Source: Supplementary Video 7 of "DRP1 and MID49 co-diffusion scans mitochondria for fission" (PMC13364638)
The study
The authors use live super-resolution microscopy (structured illumination, SIM) and single-particle tracking in human cell lines to ask how DRP1, the large GTPase responsible for mitochondrial division, behaves on the mitochondrial outer membrane.

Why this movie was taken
It is part of the basic description of DRP1 in untreated cells, here at the tip of a mitochondrion. U2OS cells carry DRP1 tagged with mEGFP at its own gene (magenta); mitochondria are labelled with MitoTracker (green). Thin lines are computed tracks of DRP1 particles, coloured by time (purple early, red late); they are drawn in full from the first frame, so they are not an image signal. The magenta outline is not explained; it is probably the software's segmentation of the particle. Single z-plane, one frame every 112 ms; the printed clock runs from 0 to 6.309 s, apparently only the early part of the colour scale. The scale bar in the frames reads 0.2 µm, although the caption says 2 µm.

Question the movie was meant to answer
How, if at all, do DRP1 particles at a mitochondrial tip change position and shape over a few seconds?

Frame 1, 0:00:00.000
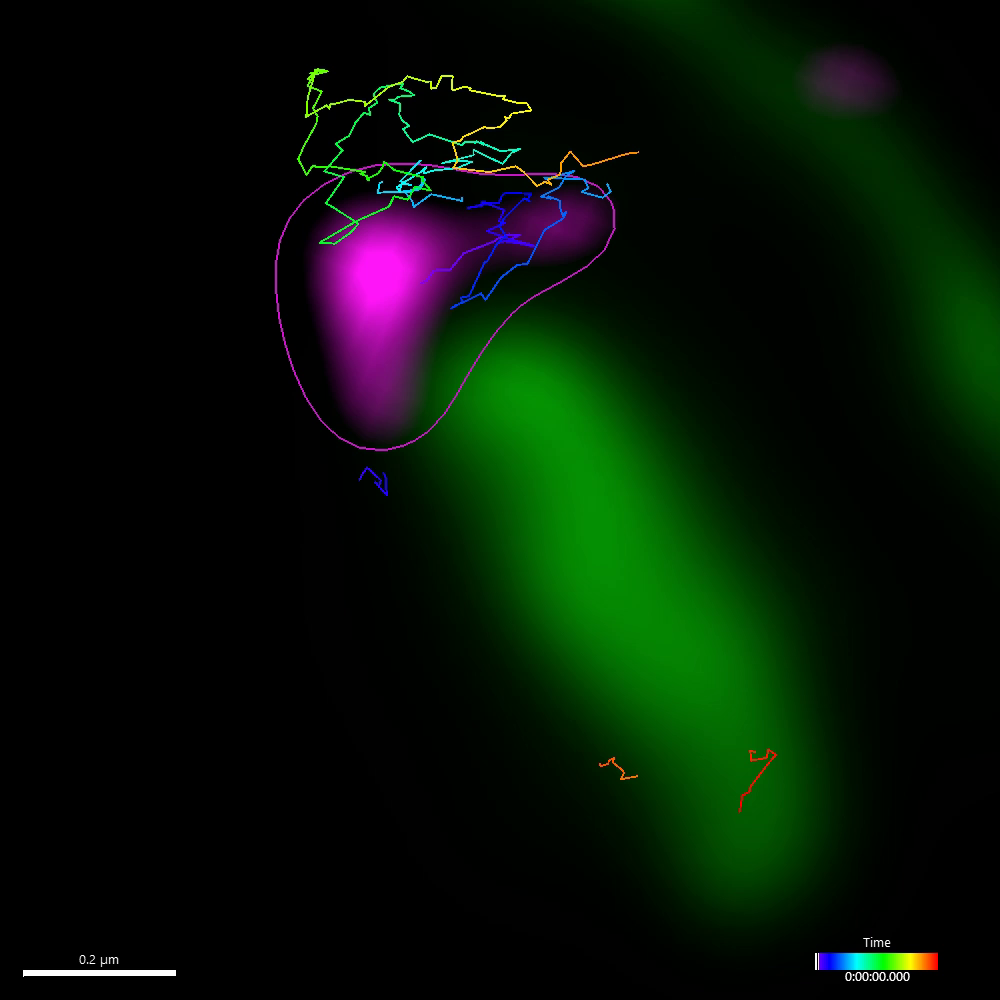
DRP1 is a large GTPase that cycles between the cytosol and the mitochondrial outer membrane, where adaptors such as MFF and MiD49/51 recruit it. From other work, it assembles into oligomers that can wrap a mitochondrion and use GTP hydrolysis to constrict it. Many DRP1 clusters never lead to division, and some stay on the new tips after one. This movie follows DRP1 at its native expression level at a mitochondrial end, to test whether the assembly stays anchored there or moves and reshapes within seconds.

At the start, a short, rod-like mitochondrion carries a DRP1 assembly over one end. The assembly is uneven: a dense, elongated part lies on one flank of the tip, and a thinner bridge joins it to a weaker lobe on the other side, so it probably holds unequal amounts of DRP1 rather than forming a uniform ring. It sits slightly beyond the MitoTracker signal, as expected for an outer-membrane protein around a labelled interior, although a shift between channels could add to the gap. A neighbouring mitochondrion carries one fainter DRP1 spot.

The mitochondrion shows no clear constriction along its length, so nothing here indicates imminent fission. This DRP1 could be left from an earlier division or newly recruited; one frame cannot say which.

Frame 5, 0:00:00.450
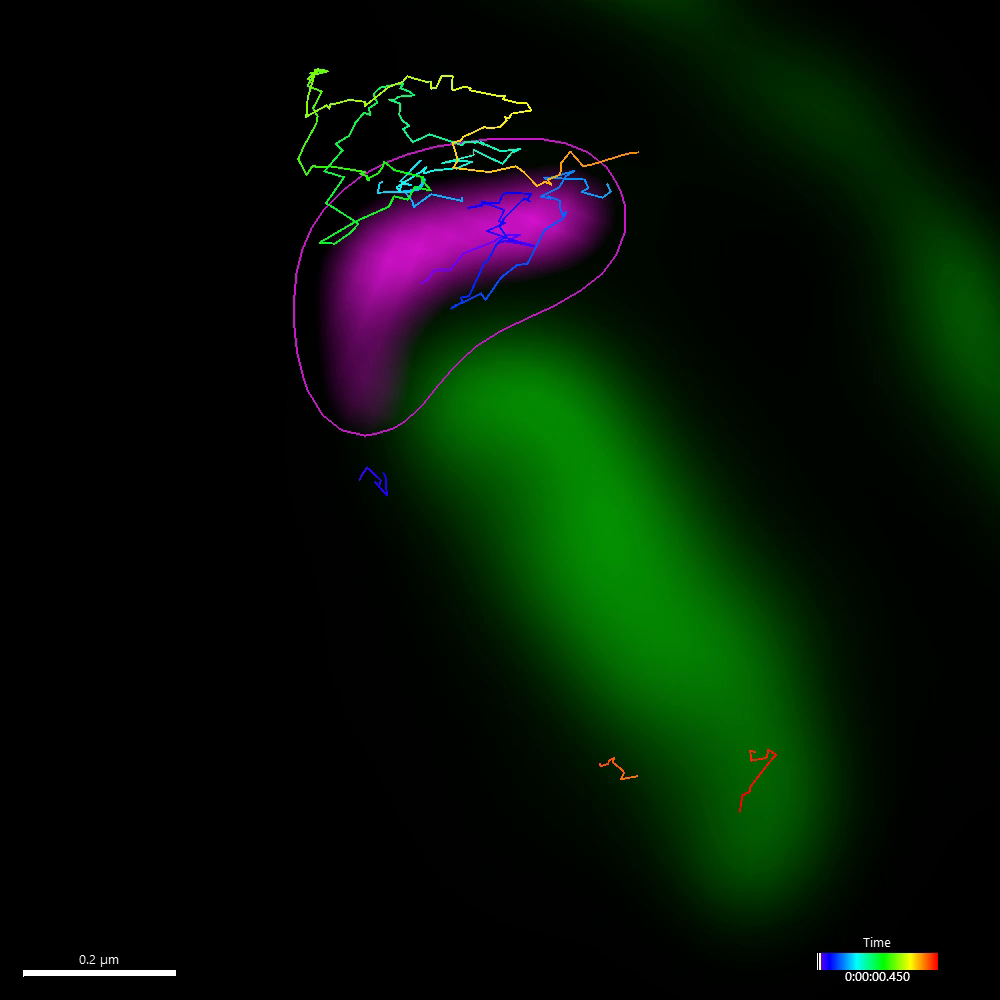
The DRP1 assembly is reshaping on the mitochondrial tip within half a second, its weight shifting from one flank toward the other. The bridge and weak lobe gain DRP1 first, by about 0.2 s, while the flank stays dense, so the visible total rises by about a quarter; the flank then clearly thins by 0.45 s, leaving a more even, curved band around the end. The mitochondrion itself barely moves and does not constrict, so the change belongs to DRP1 rather than to organelle movement.

Oligomers probably slide along the outer membrane, which fits other work in which motile DRP1 clusters distort and split into strands while stable ones keep their shape (PMC4755738). Sliding alone does not explain the early gain, however, because no matching loss is visible on the flank, although its densest part is at the display limit. Some DRP1 probably tilted into the single focal plane or was recruited. The tip assembly therefore looks mobile while remaining attached.

The faint DRP1 spot on the neighbouring mitochondrion disappears within about 0.2 s, through dissociation or movement out of focus.

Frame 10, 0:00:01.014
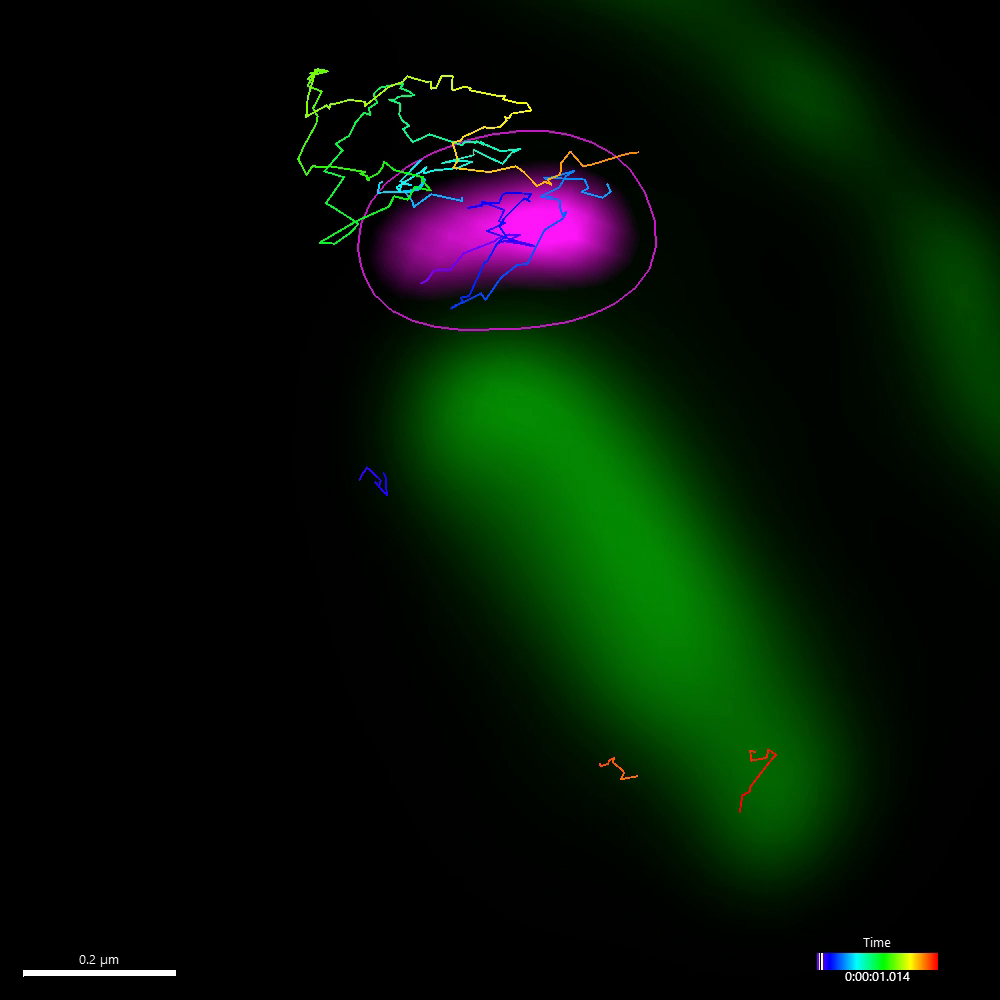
The DRP1 assembly gathers into a compact cap across the mitochondrial tip, so the even band seen at 0.45 s was only transient. DRP1 first concentrates in the lobe on the far side of the tip, by about 0.56 s, while the bend dims and the flank arm keeps its length. The arm then shortens and is gone by about 0.79 s. After that the cap stays nearly constant, still densest on that side.

In the first step the far lobe and bridge gain about as much as the bend loses, which fits DRP1 oligomers sliding along the outer membrane and packing together. The arm's withdrawal is different: the cap gains visibly less than the arm and bend lose, although its brightest part is at the display limit and could hide some gain. Part of a curved assembly probably rotated out of the focal plane, or DRP1 detached from the flank.

The mitochondrion barely moves and does not narrow, so this rapid compaction is not accompanied by visible constriction. DRP1 remains associated with the tip, despite the persistent gap to the MitoTracker signal.

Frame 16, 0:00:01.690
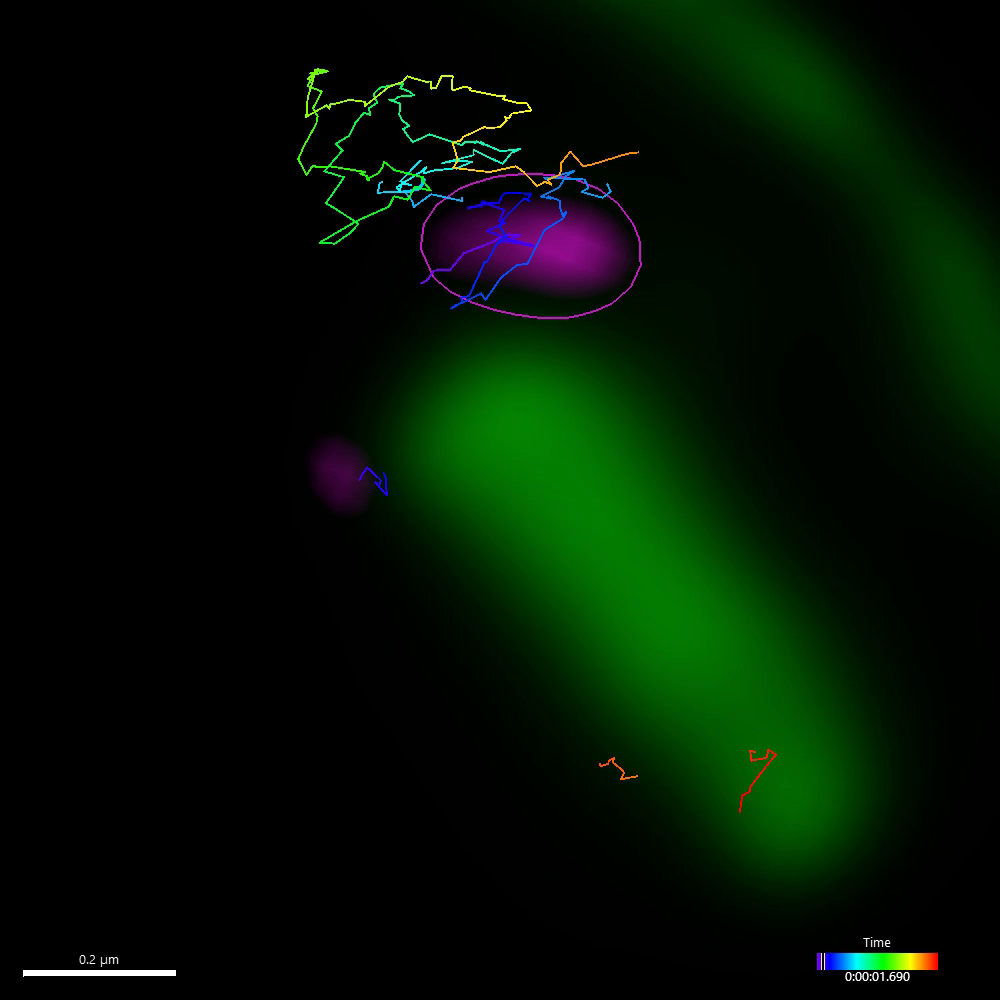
The DRP1 cap loses signal in two quick drops while its remainder stays at the mitochondrial tip. It first shortens slightly on the flank side, then, between 1.24 and 1.35 s, it dims throughout and its dense lobe evens out. It holds that level until about 1.58 s, before dimming again by 1.69 s, mainly on the flank side, leaving DRP1 weighted toward the far side once more.

Packing or sliding within the focal plane would conserve signal, so it cannot explain this interval alone. Gradual photobleaching also fits the steps poorly. Part of the assembly probably rolled around the tip out of focus, or oligomers detached. MitoTracker changes little, arguing against a large focus shift of the whole organelle.

At 1.69 s, a faint DRP1 spot appears beside the mitochondrial flank near the tip. It could be a fragment shed from the cap, a newly recruited oligomer or a particle entering focus; no visible path links it to the cap. The mitochondrion drifts slightly without constricting.

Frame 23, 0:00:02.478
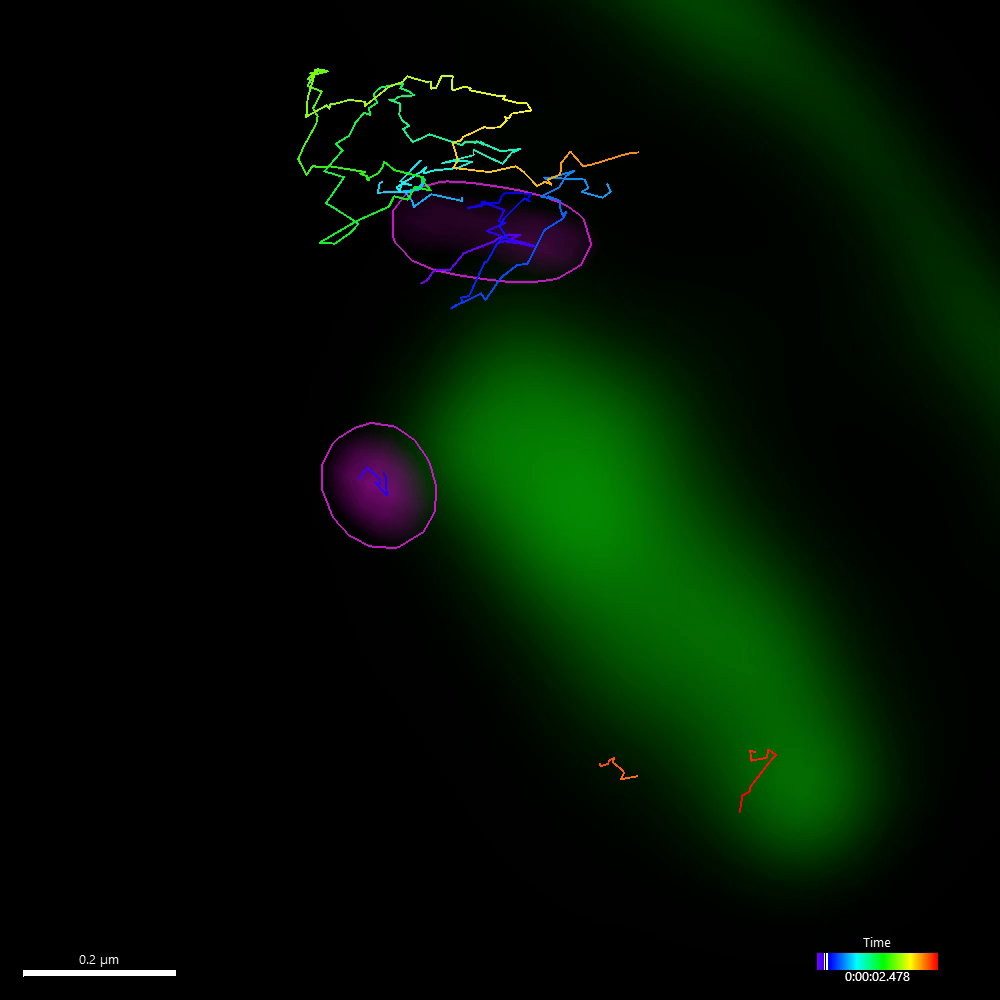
DRP1 shifts its visible weight from the tip cap to the spot beside the mitochondrial flank. At first both fade slightly, the spot by about a third, until 1.92 s. The cap then dims abruptly by 2.03 s, most of all in its flank-side portion, leaving two weak lobes joined across the tip. It fades further until about 2.37 s and then evens out, with the far side still a little denser. The spot brightens from 2.03 s, moves about 0.04 µm closer to the mitochondrion, and outshines the cap by about 2.37 s.

This reciprocal timing makes uniform photobleaching unlikely. It could reflect oligomers redistributing along the outer membrane, but no DRP1 bridge is visible between the two sites, and the spot gains less than the cap loses. The pattern would also fit a single curved assembly rolling or tilting so that one part leaves focus as another enters, or independent loss and recruitment.

The strongest MitoTracker signal retreats slightly from the tip late in the interval, while the DRP1-bearing end is at its broadest, so tilt or reshaping of this end is more plausible than it seemed earlier. No constriction is evident.

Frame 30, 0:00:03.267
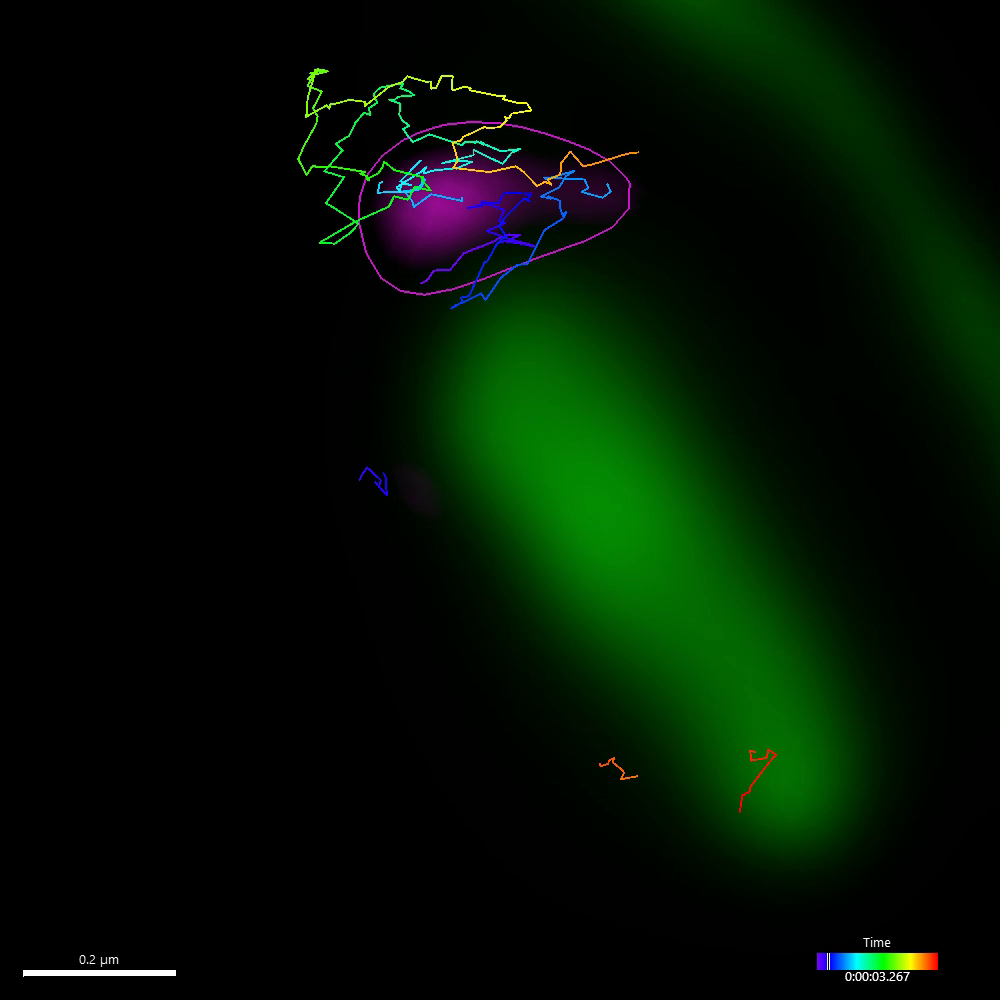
DRP1 abruptly switches its visible weight back to the tip, reversing the previous shift. Until 3.04 s the flank spot stays strong, brightest at about 2.82 s, when the cap is only a trace; the cap recovers slightly at 2.93 s and weakens again. Within a single frame, by 3.15 s, the spot collapses to a faint remnant nearer the mitochondrion, and a dense lobe appears on the side of the tip facing it. By 3.27 s this lobe holds steady, with a weak extension reaching across the tip.

Loss and gain in the same step suggest the two sites are linked, but the tip gains nearly twice what the spot loses and no DRP1 is caught in between. Direct travel would cover about 0.38 µm by the printed bar in one frame, over 3 µm/s; motile DRP1 clusters elsewhere move at about 0.05 µm/s (PMC4755738). A curved assembly swinging through focus is therefore the stronger explanation: the mitochondrial end narrows and its MitoTracker signal extends tipward at about the same time. Coincidental detachment and recruitment remains possible.

The recovery argues against bleaching as the main cause of the earlier dimming; if that DRP1 had detached, fresh DRP1 must have replaced it. The rod still shows no local constriction.

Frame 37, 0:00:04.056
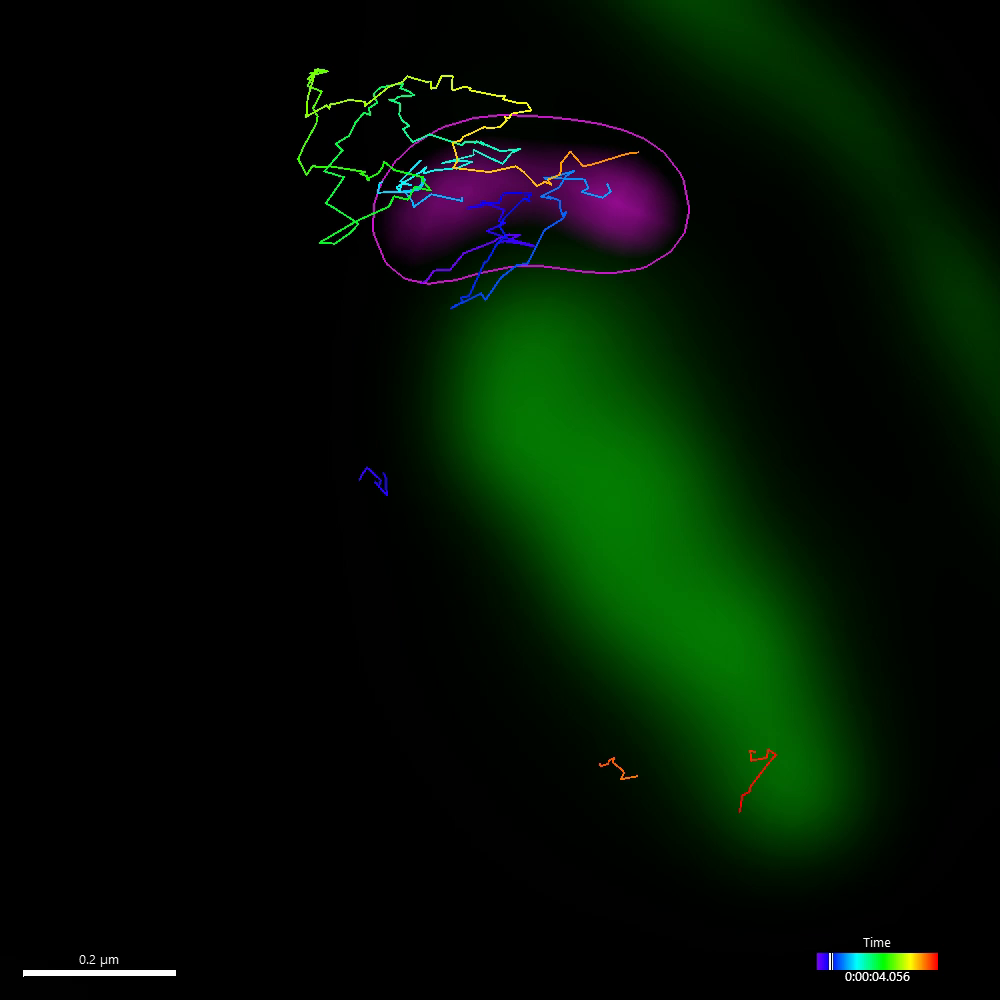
DRP1 now crosses the mitochondrial tip through a continuous arc, its weight ending in the lobe nearer the neighbouring mitochondrion. The opposite lobe stays dominant until about 3.5 s. By 3.6 s the connection and the weaker lobe have both gained DRP1 while the dense lobe remains strong. From 3.83 to 4.06 s, the receiving lobe condenses as the original one and the bridge fade.

Unlike the earlier jump, this shift has visible intermediates, which favours oligomers redistributing within a connected assembly, over roughly 0.23 µm by the printed bar. Sliding alone does not explain the early gain, however, because DRP1 rises at one end before falling at the other. More of the assembly probably entered focus, or DRP1 was recruited. The flank remnant vanishes by 3.49 s but looks too faint to supply this gain.

MitoTracker becomes more even along the rod, so some tilt or reshaping is possible. The arc curves around the tip without visible constriction, consistent with a mobile DRP1 cap rather than active division.

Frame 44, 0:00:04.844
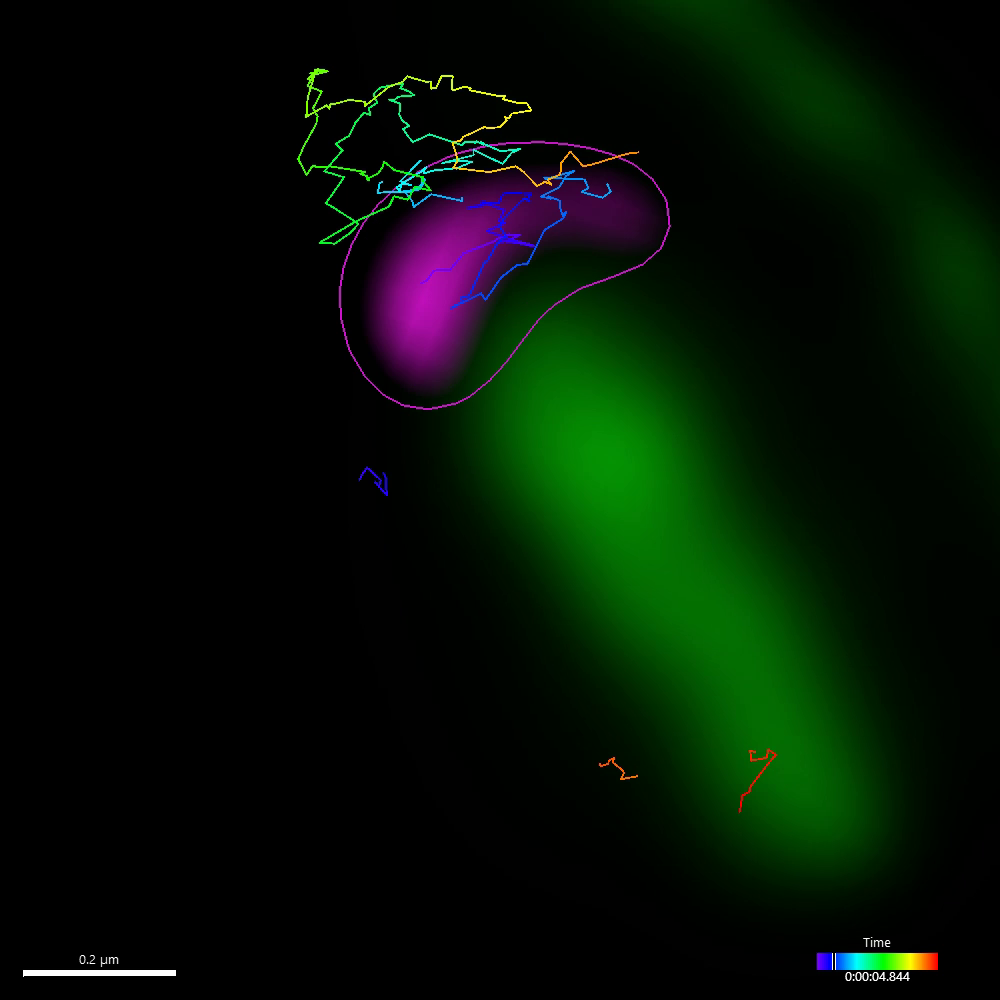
The DRP1 assembly spreads back down the mitochondrial flank facing away from the neighbour, then abruptly becomes dense there, returning to much the same uneven layout as at the start. The lobe nearest the neighbour weakens from about 4.28 s. By 4.51 s a faint arm reaches down the flank, and until 4.73 s DRP1 forms a dim, fairly even arc. Within one frame, by 4.84 s, the arm brightens strongly while the opposite lobe stays faint and connected.

The slow phase fits oligomers spreading along the outer membrane within a continuous assembly. The final step does not: the flank gains far more signal than the rest of the arc loses, so DRP1 must have entered focus or arrived from the cytosol. Rotation is probably the larger contributor, because the MitoTracker-labelled end tapers and shifts away from that flank at about the same time. Recurrence of this layout favours one persistent, flexible cap over repeated disassembly and rebuilding. The rod still shows no localised constriction.

